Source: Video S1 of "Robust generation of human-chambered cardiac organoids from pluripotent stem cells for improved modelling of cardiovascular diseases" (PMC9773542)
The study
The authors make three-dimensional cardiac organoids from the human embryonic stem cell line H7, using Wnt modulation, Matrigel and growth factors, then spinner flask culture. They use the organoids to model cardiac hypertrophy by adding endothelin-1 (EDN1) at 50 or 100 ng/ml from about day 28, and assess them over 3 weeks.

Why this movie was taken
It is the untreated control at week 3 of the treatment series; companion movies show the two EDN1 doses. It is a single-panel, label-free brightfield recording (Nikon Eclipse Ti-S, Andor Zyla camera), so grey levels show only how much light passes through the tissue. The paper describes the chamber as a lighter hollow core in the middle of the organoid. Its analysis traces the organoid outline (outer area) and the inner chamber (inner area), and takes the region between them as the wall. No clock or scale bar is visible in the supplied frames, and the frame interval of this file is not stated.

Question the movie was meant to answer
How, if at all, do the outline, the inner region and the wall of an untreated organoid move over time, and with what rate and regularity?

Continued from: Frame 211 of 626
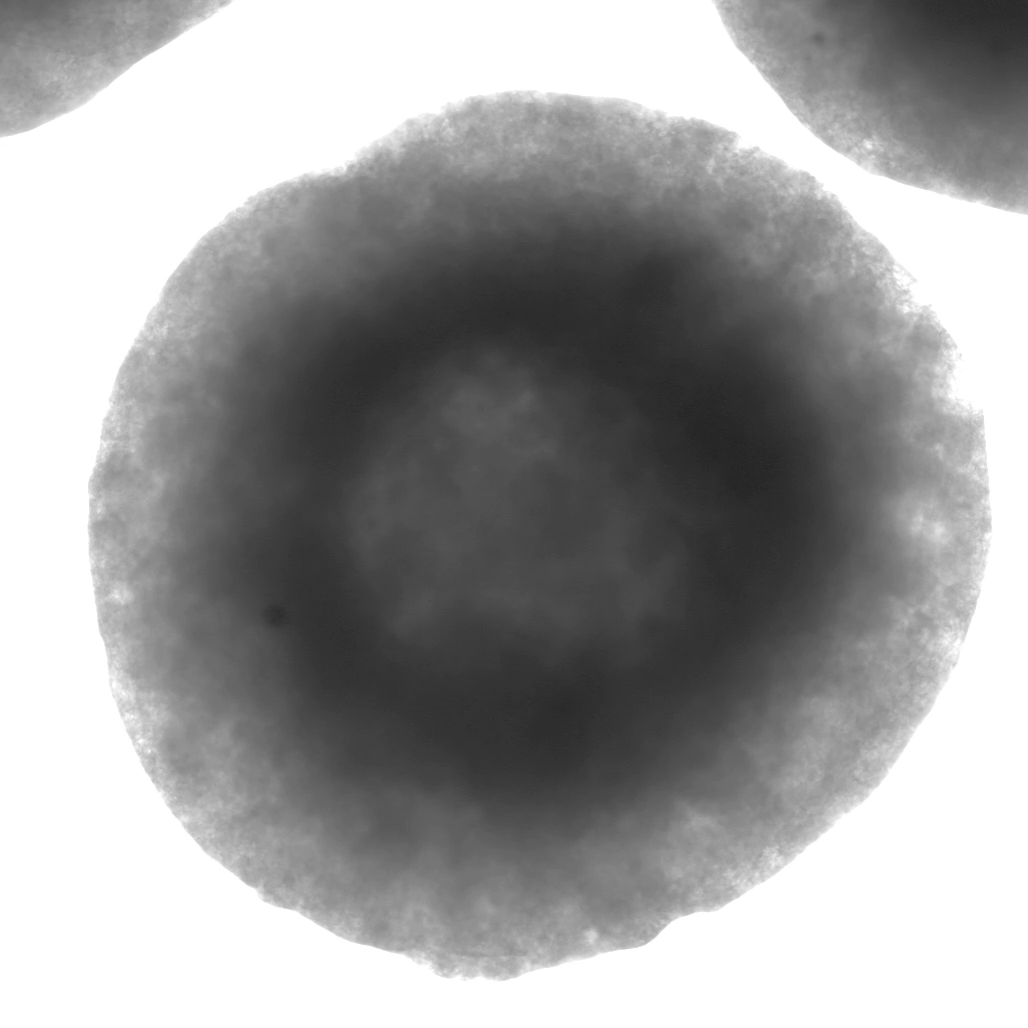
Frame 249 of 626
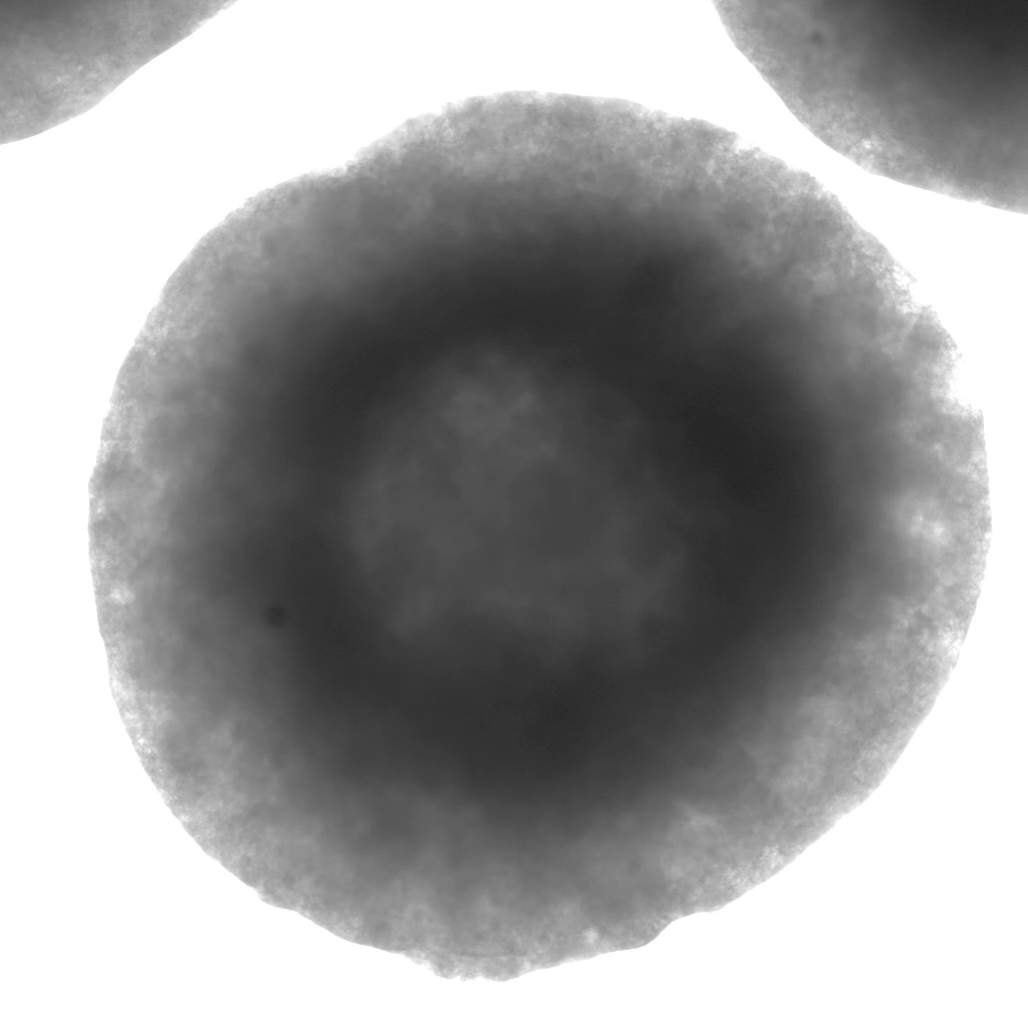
The central organoid and the neighbour nearer the pale gap contract almost together, but the order has reversed. The neighbour peaks near frame 239 and the central organoid near 241, having led by four frames last time and by about eight near the start. The central spacing is about 62 frames and the neighbour's about 56, so the faster neighbour is gradually overtaking. Two unlinked pacemakers with slightly different periods would drift through phase this way.

In the central organoid, the wall again closes inward from all sides, the paler centre dims by nearly 3%, and both have mostly recovered by frame 249. The size of the movement matches earlier beats, so the same muscle is probably recruited each time. The neighbour farther from the pale gap completes its previous contraction: its margin is mostly back by about 217 to 223, and it then rests while the other two beat.

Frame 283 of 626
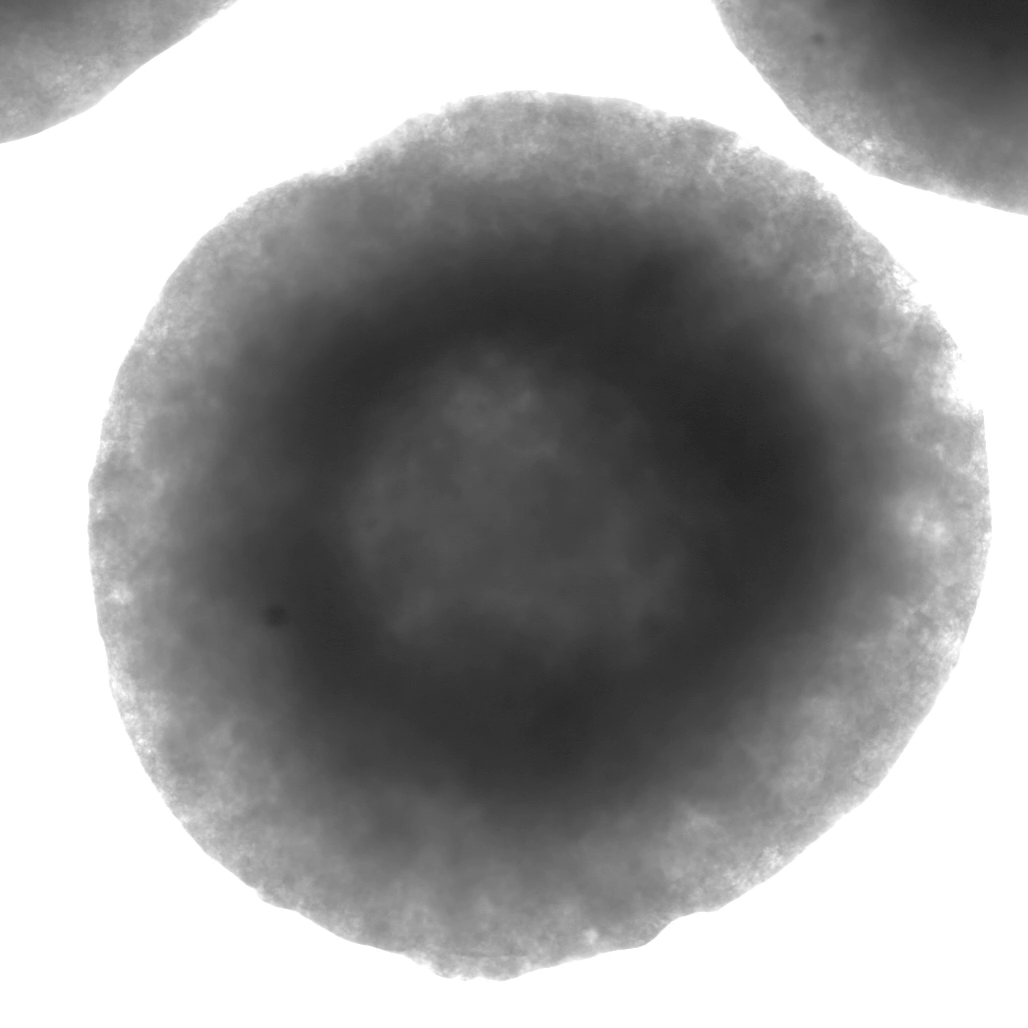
The neighbour farther from the pale gap contracts alone. Its margin starts inward after about frame 265, peaks near 271 and is almost fully back by 283. This beat comes about 60 frames after its last, matching the spacing before that, although an earlier gap was about 90. Its pacemaker-like cells may fire every 60 frames or so with occasional delays, or some impulses may not recruit the muscle.

The central organoid finishes relaxing within the first few frames and then rests, with its wall landmarks and paler centre in place. About 42 frames have passed since its peak near 241, so this is an ordinary pause for spacings of about 54 to 68 frames. The neighbour nearer the pale gap also rests. Neither moves with the lone beat, which again shows that each organoid's shortening is its own.

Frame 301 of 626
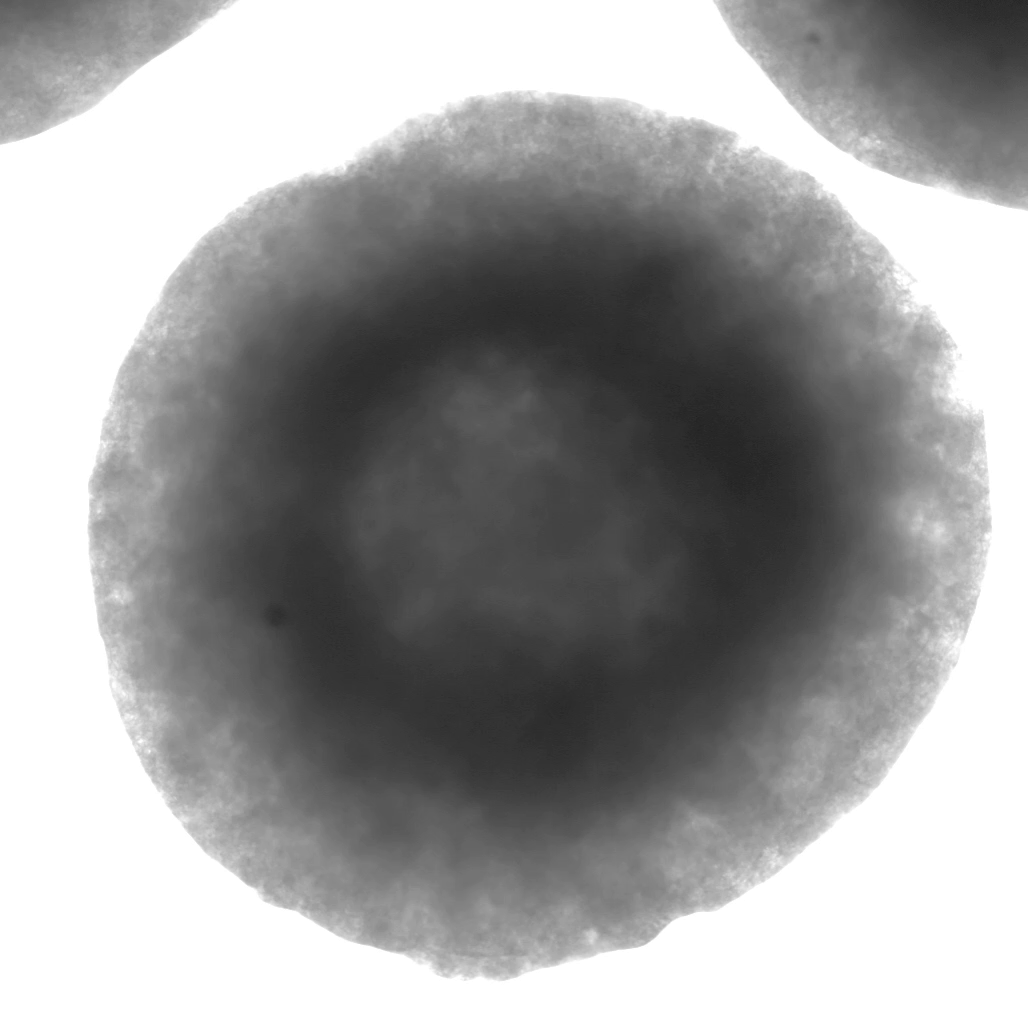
The neighbour nearer the pale gap begins a new contraction, later than usual. Its margin holds still through about frame 297, then is almost fully drawn in by 301, and its inner dark spot shifts with it, mostly sideways, so tissue behind the edge moves too. The abrupt onset fits an action potential releasing calcium and engaging cross-bridges, though the return stroke is not yet visible. About 64 frames separate this onset from the previous one, against 56 to 60 before, so its pacemaker-like cells probably took longer to reach threshold.

The central organoid is still at rest about 60 frames after its last peak, with wall landmarks and paler centre in place. That is within its usual range, so no beat has been missed. Its neighbour now leads, where earlier it followed, which continues the drift between the two rhythms. The other neighbour has settled after its beat near 271 and stays relaxed.

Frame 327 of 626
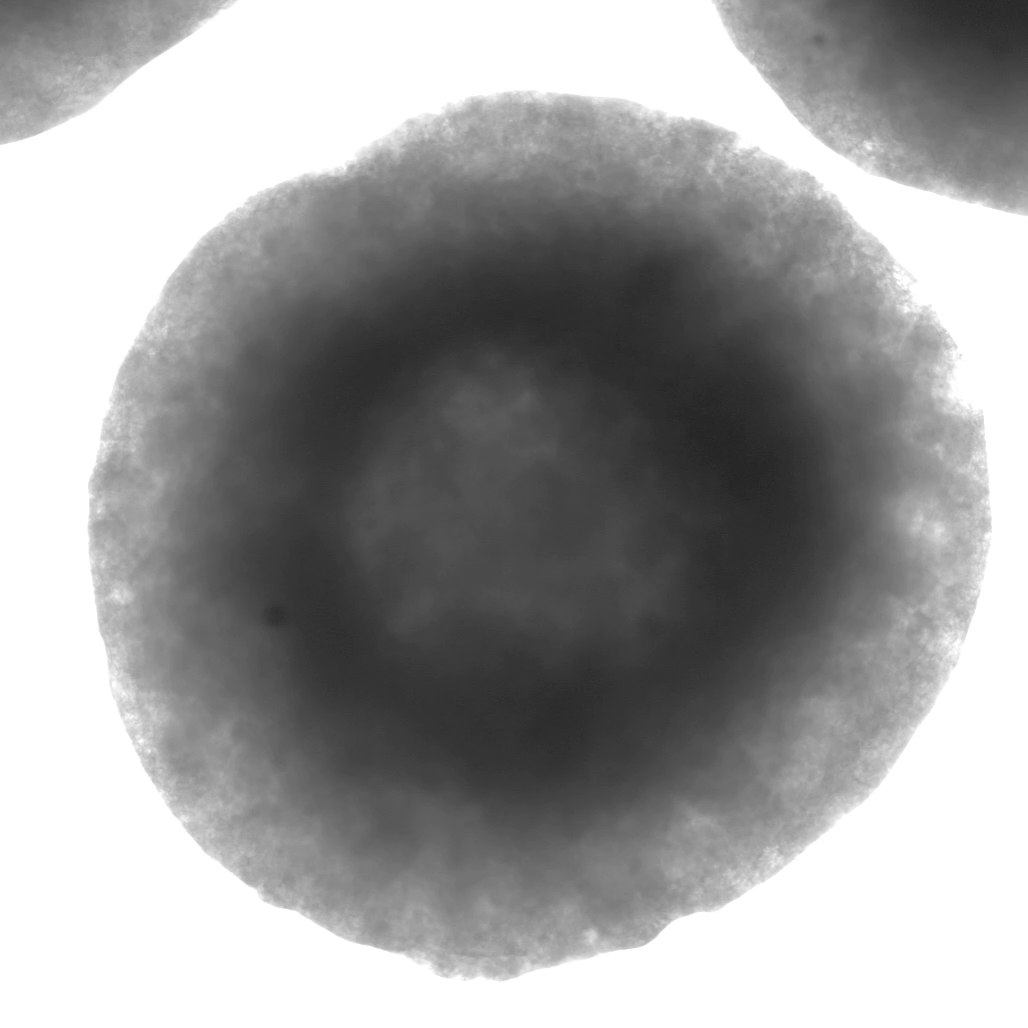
The central organoid contracts just behind its neighbour. Its wall starts inward at about frame 303, peaks near 307 to 309 and is mostly relaxed by 317, with the paler centre dimming by nearly 3% and recovering. About 66 frames separate this from its previous peak, within its range of about 54 to 68. The pull is again directed toward its own centre and not toward the neighbour, so it is active shortening of this wall.

The neighbour nearer the pale gap peaks near 303 and is mostly back by about 311, its dark spot returning too. Calcium is probably being pumped back into the sarcoplasmic reticulum, so cross-bridges detach and elastic tissue re-extends the muscle. Seen alone, this pair could look like one organoid triggering the other. In earlier pairs the central organoid came first, so two independent rhythms passing through phase remain the better explanation. The other neighbour stays at rest.

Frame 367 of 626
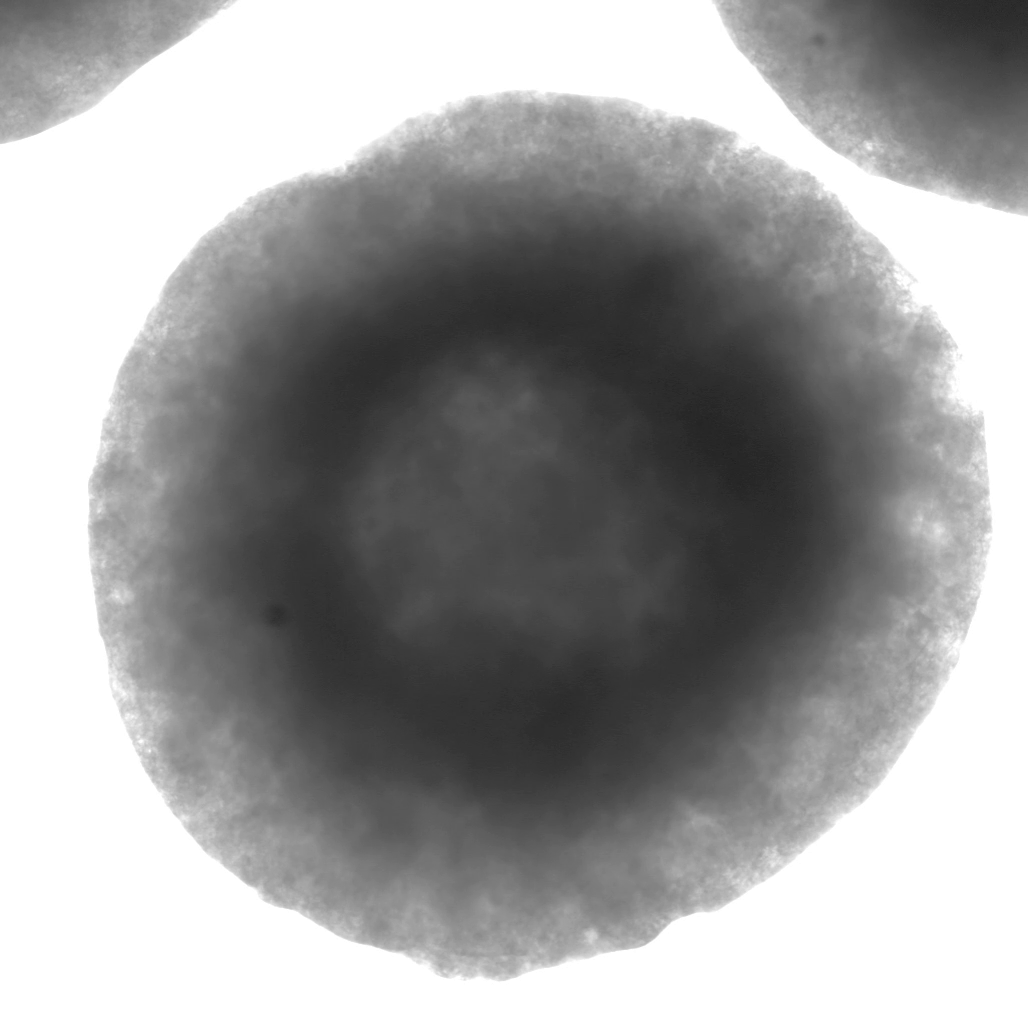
The two neighbours beat in turn while the central organoid rests. The one farther from the pale gap peaks near frame 345 and is mostly back by about 359, some 74 frames after its last beat. The nearer one peaks near 353 and is mostly back by 361, only about 50 frames after its last. Its previous interval was long, about 64, so the late beat was not the start of slowing: the short interval brings it back to its average spacing near 57. Variable threshold timing could do this, and so could a steady pacemaker whose impulse was once slow to reach the rest of the muscle.

The central organoid stays relaxed through both beats, with wall landmarks and paler centre in place, so it is not driven by either neighbour. At frame 367 its wall shows the first trace of inward movement, about 60 frames after its last peak. That is probably the start of its next contraction, on its own schedule.

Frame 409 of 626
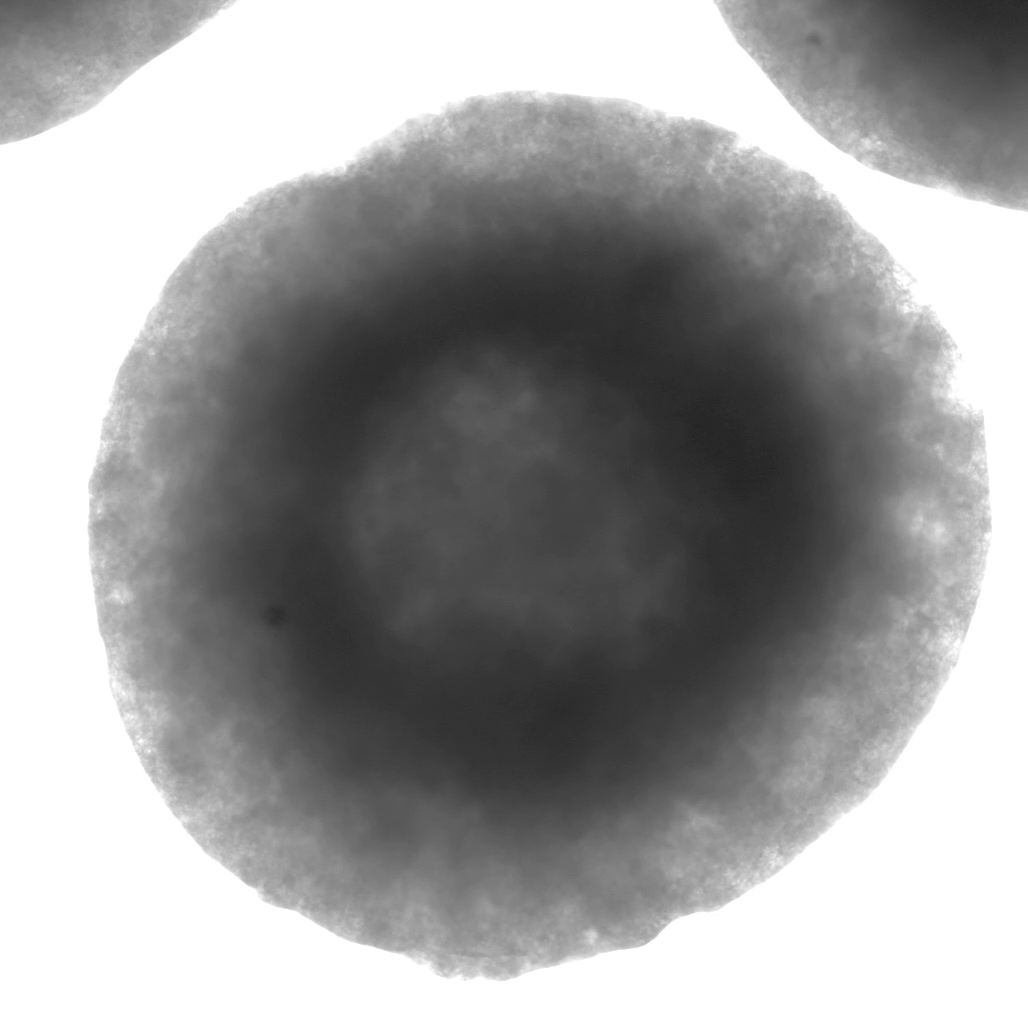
The central organoid gives its cleanest beat so far, because both neighbours are relaxed. Its wall is drawn inward from all sides to a peak near frame 371 and is mostly back by about 379, while the paler centre dims by nearly 3%. A focus change or shift of the field would have moved the neighbours as well, so this is its own muscle shortening. The spacing from the previous beat is about 64 frames.

The neighbour nearer the pale gap starts its next contraction at about frame 405 and is almost fully drawn in by 409, close to its usual spacing. Its inner dark spot moves mostly sideways and not straight in with the edge, so its tissue probably shortens unevenly, as expected if its muscle is not uniformly distributed or aligned. It begins more than 30 frames after the central beat, so the near-coincidence around frame 305 has already broken. The other neighbour stays relaxed.

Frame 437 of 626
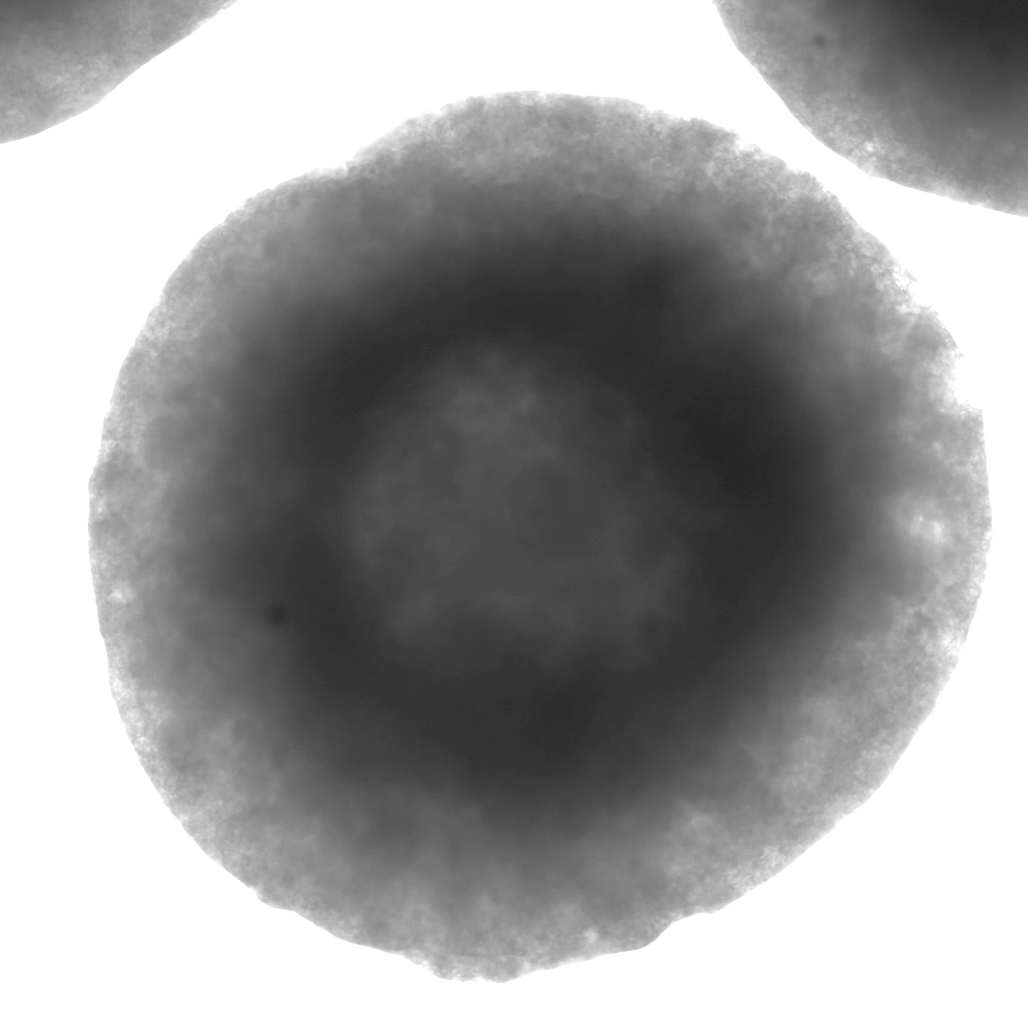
All three organoids are active in this interval, each at a different stage. The neighbour nearer the pale gap passes its peak near frame 411 and is mostly back by about 419. The one farther from the gap then contracts, peaking near 423 and returning through 437, about 78 frames after its last beat. The central organoid follows, with its wall drawn inward to a peak near 431, about 60 frames after its previous one.

At frame 437 the central organoid is still relaxing. Its wall landmarks are roughly halfway back and the paler centre has regained about two thirds of its brightness. This explains why the rim beside the pale gap sits slightly inward: the whole wall is still short. The outline itself moves by well under 1%, so the beat is easier to see in the texture of the wall than at its edge. Calcium reuptake probably sets the pace of this return.

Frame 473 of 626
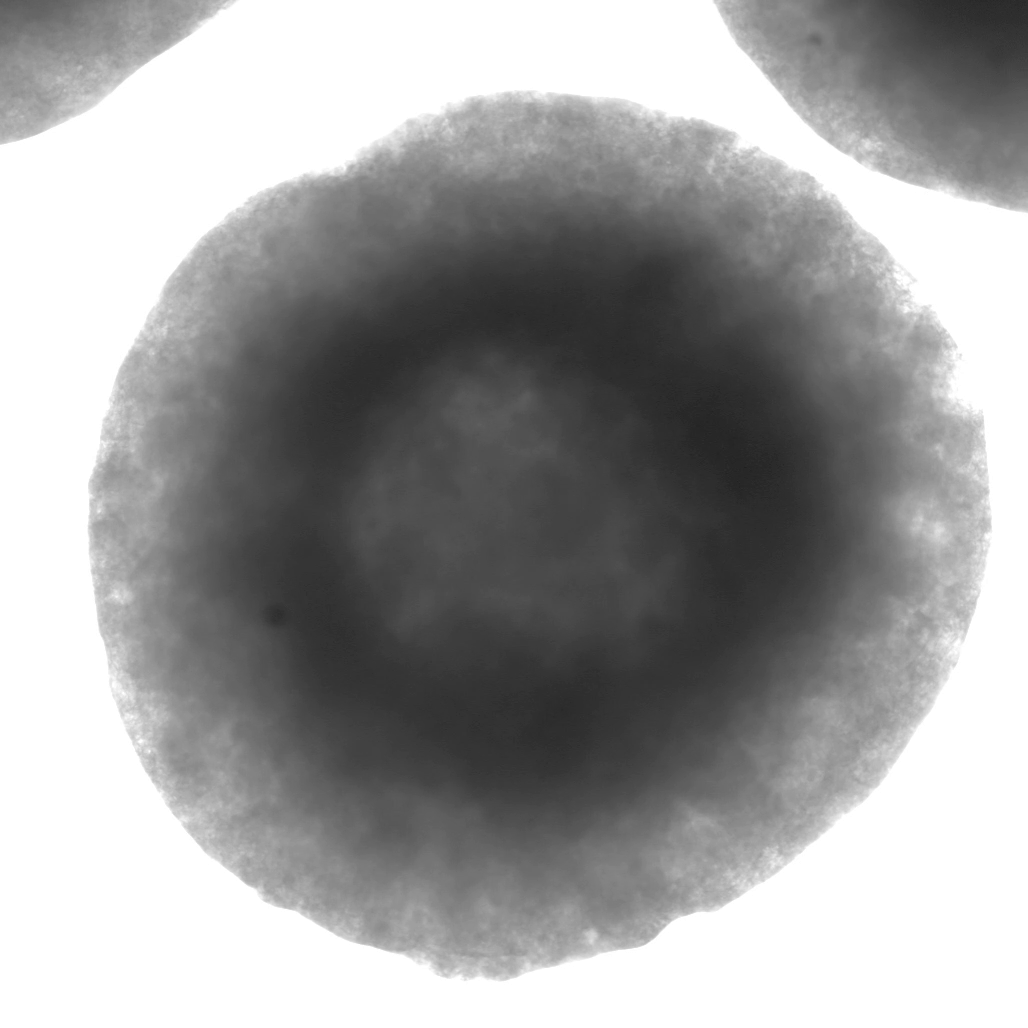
The central organoid finishes relaxing within the first few frames and then rests. Its wall landmarks ease outward on all sides, including the margin beside the pale gap, and the paler centre returns to full brightness by about frame 441. The movement at the gap was therefore part of a whole-wall beat and not a local twitch. It then holds still for about 30 frames, as expected with spacings near 60.

The neighbour nearer the pale gap contracts again, peaking near frame 471 and already easing outward at 473. The spacing is about 60 frames, so it remains close to its average. Its inner dark spot is displaced sideways as in earlier beats, which suggests that the same unevenly arranged muscle shortens each time. The other neighbour completes its slow return from the beat near 423 and rests. The central organoid does not move with its neighbour's pull.

